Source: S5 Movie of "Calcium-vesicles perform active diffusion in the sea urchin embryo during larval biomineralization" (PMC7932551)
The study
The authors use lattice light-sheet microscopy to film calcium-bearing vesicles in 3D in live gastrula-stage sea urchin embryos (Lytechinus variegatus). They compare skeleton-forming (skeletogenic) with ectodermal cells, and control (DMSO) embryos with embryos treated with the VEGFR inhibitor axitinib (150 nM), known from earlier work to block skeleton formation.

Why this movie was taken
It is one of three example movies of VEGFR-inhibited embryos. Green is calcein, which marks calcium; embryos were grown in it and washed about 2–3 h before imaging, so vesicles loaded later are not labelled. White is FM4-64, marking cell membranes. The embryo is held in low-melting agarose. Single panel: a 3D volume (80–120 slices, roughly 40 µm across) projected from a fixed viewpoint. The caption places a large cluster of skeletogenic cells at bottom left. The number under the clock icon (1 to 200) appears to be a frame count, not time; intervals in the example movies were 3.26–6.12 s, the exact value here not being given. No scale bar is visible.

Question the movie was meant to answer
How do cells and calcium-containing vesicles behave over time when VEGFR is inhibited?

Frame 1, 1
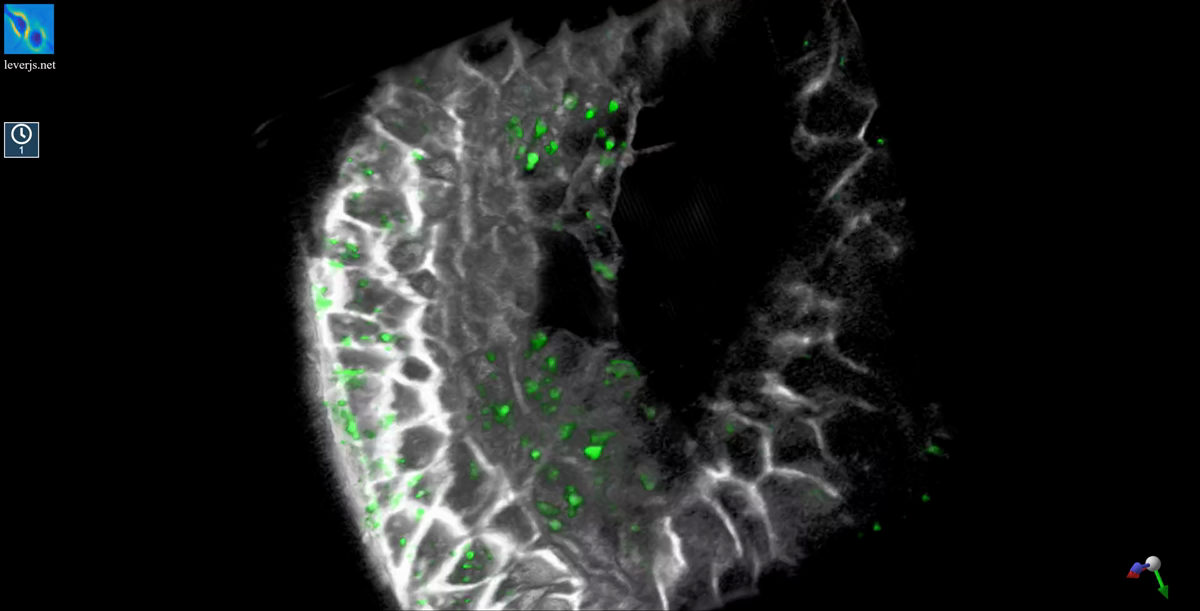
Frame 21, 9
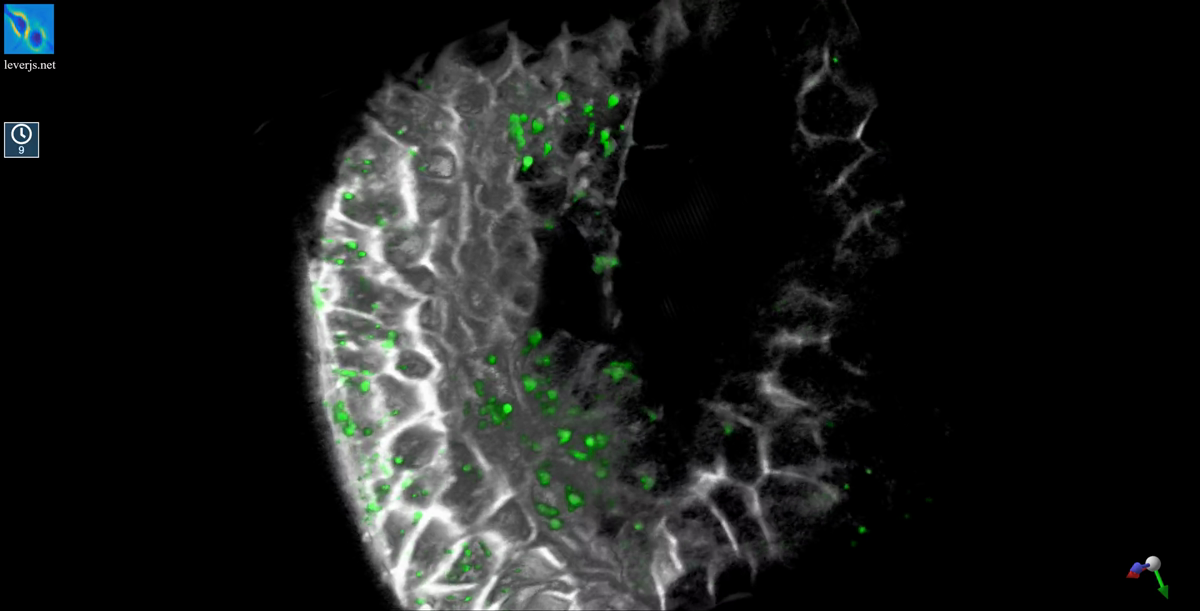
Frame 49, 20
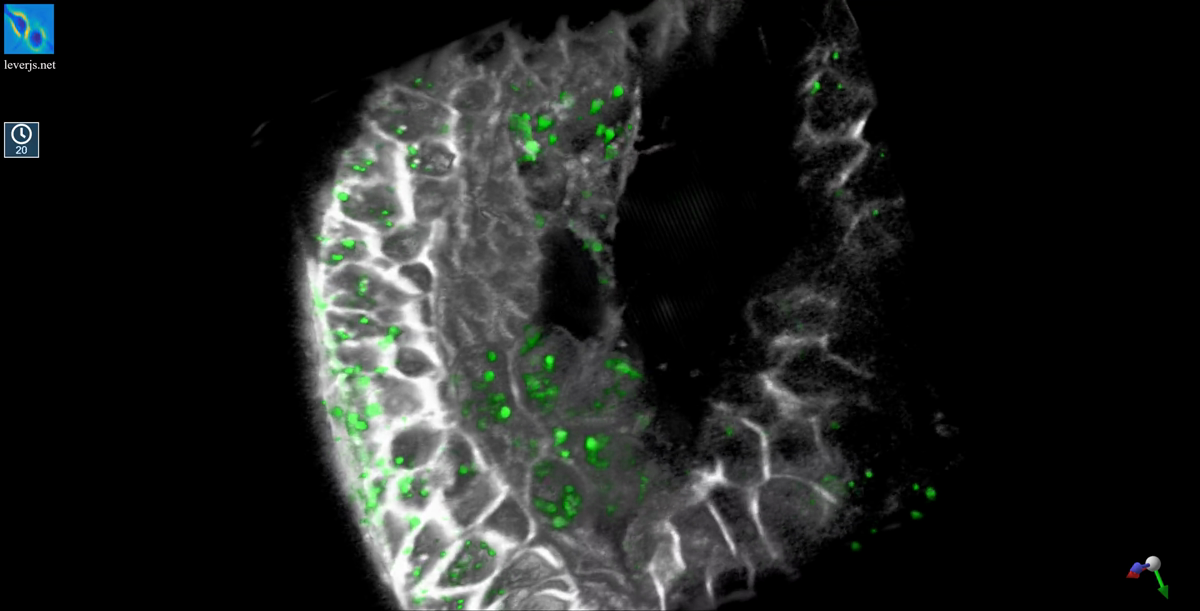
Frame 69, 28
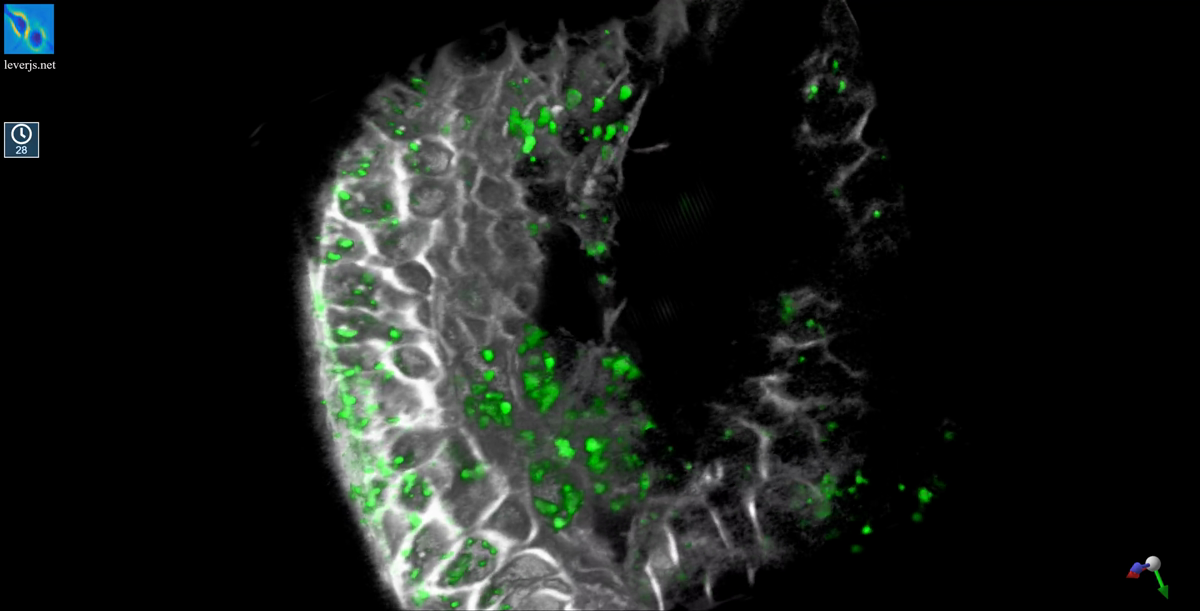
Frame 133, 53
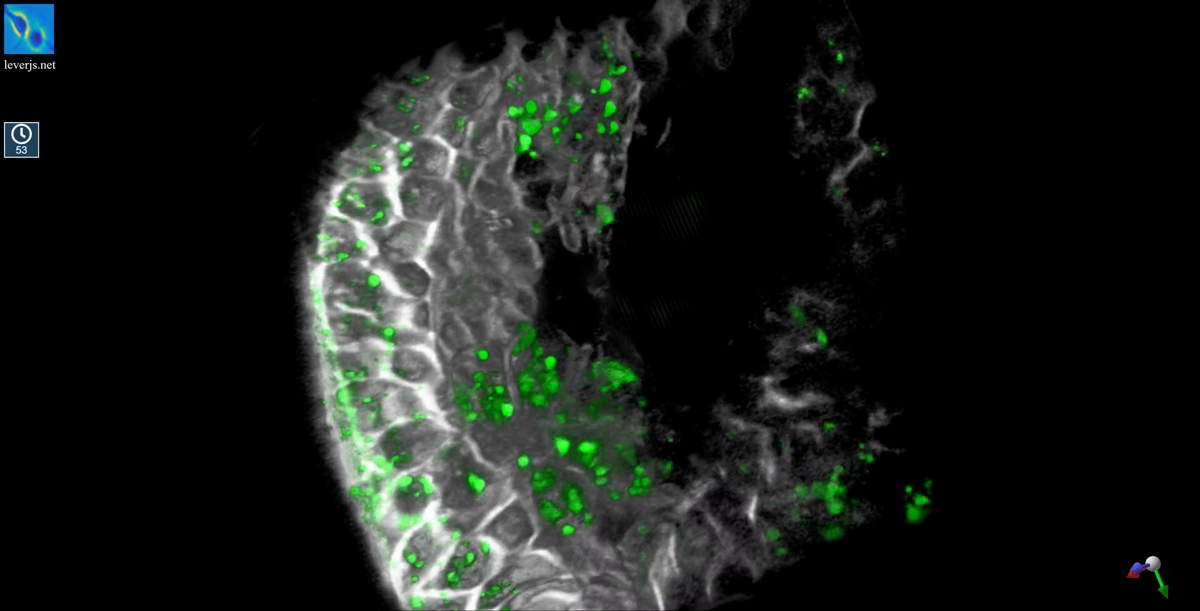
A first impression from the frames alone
A curved, partly doubled cell interface becomes one straight, bright septum, then bends and fades late. Seen: early on (to about frame 133) the interface is curved and in places looks like two parallel FM4-64 lines. From about frame 175-204 it is a single straight, bright, rod-like line with a free-looking lower end. It stays straight for more than 100 clock steps, tilts and bows from about frame 417-467, and is faint by frame 477-503. Calcein bodies stay on their own sides. Inference: two apposed membranes may zip into a flat contact between cells of matched cortical tension, and the later bowing would mean that balance is lost or the contact begins to open. A less likely alternative is the membrane sheath of a thin post-wash mineral rod that calcein would miss. My earlier notes treated this structure as a static barrier; its straightening and later bending were not explained. Skeletogenic cells are normally syncytial, so a persistent septum under VEGFR inhibition is worth checking.

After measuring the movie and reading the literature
A wall between skeleton-making cells straightens and tilts
In one drug-treated sea urchin embryo, one boundary between two skeleton-forming cell bodies appears to go from bowed to nearly straight and much brighter and then tilts, but a flat movie cannot show whether the wall changed shape or merely turned, and its sudden final fading is mostly a whole-picture effect.

The test that would settle this finding, reslicing the volume across the line, cannot be run on a fixed projection. What follows is about one boundary in one embryo.

That boundary is real. In the upper part of the skeletogenic cluster a membrane-dye line separates two vesicle-filled bodies from the first frame. It bulges left early (sagitta/chord -0.060), is essentially straight at clocks 66-80 (-0.004), then bows weakly the other way (+0.017 to +0.027). It turns from about +17 to -18 degrees and roughly triples in brightness with little lasting change of width. Calcein is almost absent on the line and common beside it.

Two parts weaken. The 'double line' is an intermittent dash to one side, in up to about half of clocks 26-50. It does not steadily converge, and reappears in part of clocks 81-100. A brief widening near clocks 58-62 is the best evidence for zipping and is slight. The late fade is mostly frame-wide: between clocks 187 and 188 the picture loses 28% of its white signal, the ectoderm dims, and the septum falls from 84 to 37. A local decline just before, with steady references, remains unexplained. The late bow is chiefly a curl of the lower end.

The likeliest identity is an ordinary contact between two bodies. Why it straightens and brightens is not shown. The ectoderm drifts and its visible pattern changes over the early movie, and haze around the line falls, so turning or a change of depth probably contributes. But no special ectoderm change marks clocks 62-92, when most brightening occurs, and the line stays bright later while the ectoderm keeps changing. Real flattening therefore stays possible. The first reader's refutation is neither proved nor excluded.

An unlabelled mineral rod is unlikely: the S4 unlabelled spicule looks like two parallel lines with a lumen, though my detector caught that pair in only 15 of 40 rows.

A wall need not conflict with a syncytium, since published descriptions place fusion at filopodia and the cable; that compatibility is inference. S4 also shows a bright boundary between bodies. None of five other movies showed the same sequence, but they were sampled sparsely and two were unsuitable, so nothing can be said about VEGFR inhibition.

The source paper prints the septum in Fig 3B, unlabelled; the passages searched do not mention it. Several figures and supplements were not opened. Interest is low, beyond a caution about the late frames.

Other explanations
1. Real flattening through a shift in pressure or tension between the two bodies: about 35% as the main cause. For: signed curvature passes smoothly through zero, and no discrete ectoderm turn was found at the brightening. Against: foreshortening of a curved sheet can do the same; the reversal is small; tension was not measured. 2. Zipping of two membranes: about 8%. For: second-line frames mainly before clock 65 and a brief width rise to 7.5-8 px at clocks 58-62 followed by about 6 px. Against: the second line is a short intermittent dash, shows no steady convergence and recurs in 35% of clocks 81-100 in the top fifth. 3. Contact opening at the end: about 3%. For: decline before the step. Against: the final fade is frame-wide and a single line remains at frame 503. 4. Sheath of an unlabelled mineral rod: about 3%. Against: one peak, bends, junction above, and a drug reported to block spicules; in S4 the unlabelled spicule looks like two parallel lines with a darker lumen, although my detector gave an 11-14 px pair in only 15 of 40 sampled rows and movie magnification may differ. 5. Display scaling alone for the mid-movie brightening: about 3%; references changed 202 to 232 (and are near saturation) while the line tripled.

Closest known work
Nearest: PMC7932551 (opened): same embryo, Fig 3B shows the septum; what it leaves out is any mention or measurement of it. PMC8903837 (opened passages): skeletogenic filopodia fuse into a cable joining cells in a syncytium; without KirrelL contacts form but do not fuse; no boundary time-lapse or VEGFR drug in the passages read. PMC12315553 (opened passages): same lab, axitinib, fusion through filopodia into a syncytial network; no boundary dynamics in the passages read. PMC10994658: listed, not opened. One general search on persistent septa and contact curvature returned nothing relevant. Left as new: only the curvature, tilt and brightness measurements of 1 boundary.

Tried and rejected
First tracker overstated curvature by including the lower tail and switching paths; replaced by a contrast-gated fit, which still starts from that tracker's hand-placed anchors. First doubling detector missed a visible dash; the wider one finds it but is an imperfect control on S4 (15 of 40 rows). Ectoderm ridge strength was too flat to be a useful brightness reference. Correlation with clock 100 cannot separate rotation from remodelling. Not possible here: reslicing, birefringence, a count of septa across embryos, tension measurement.

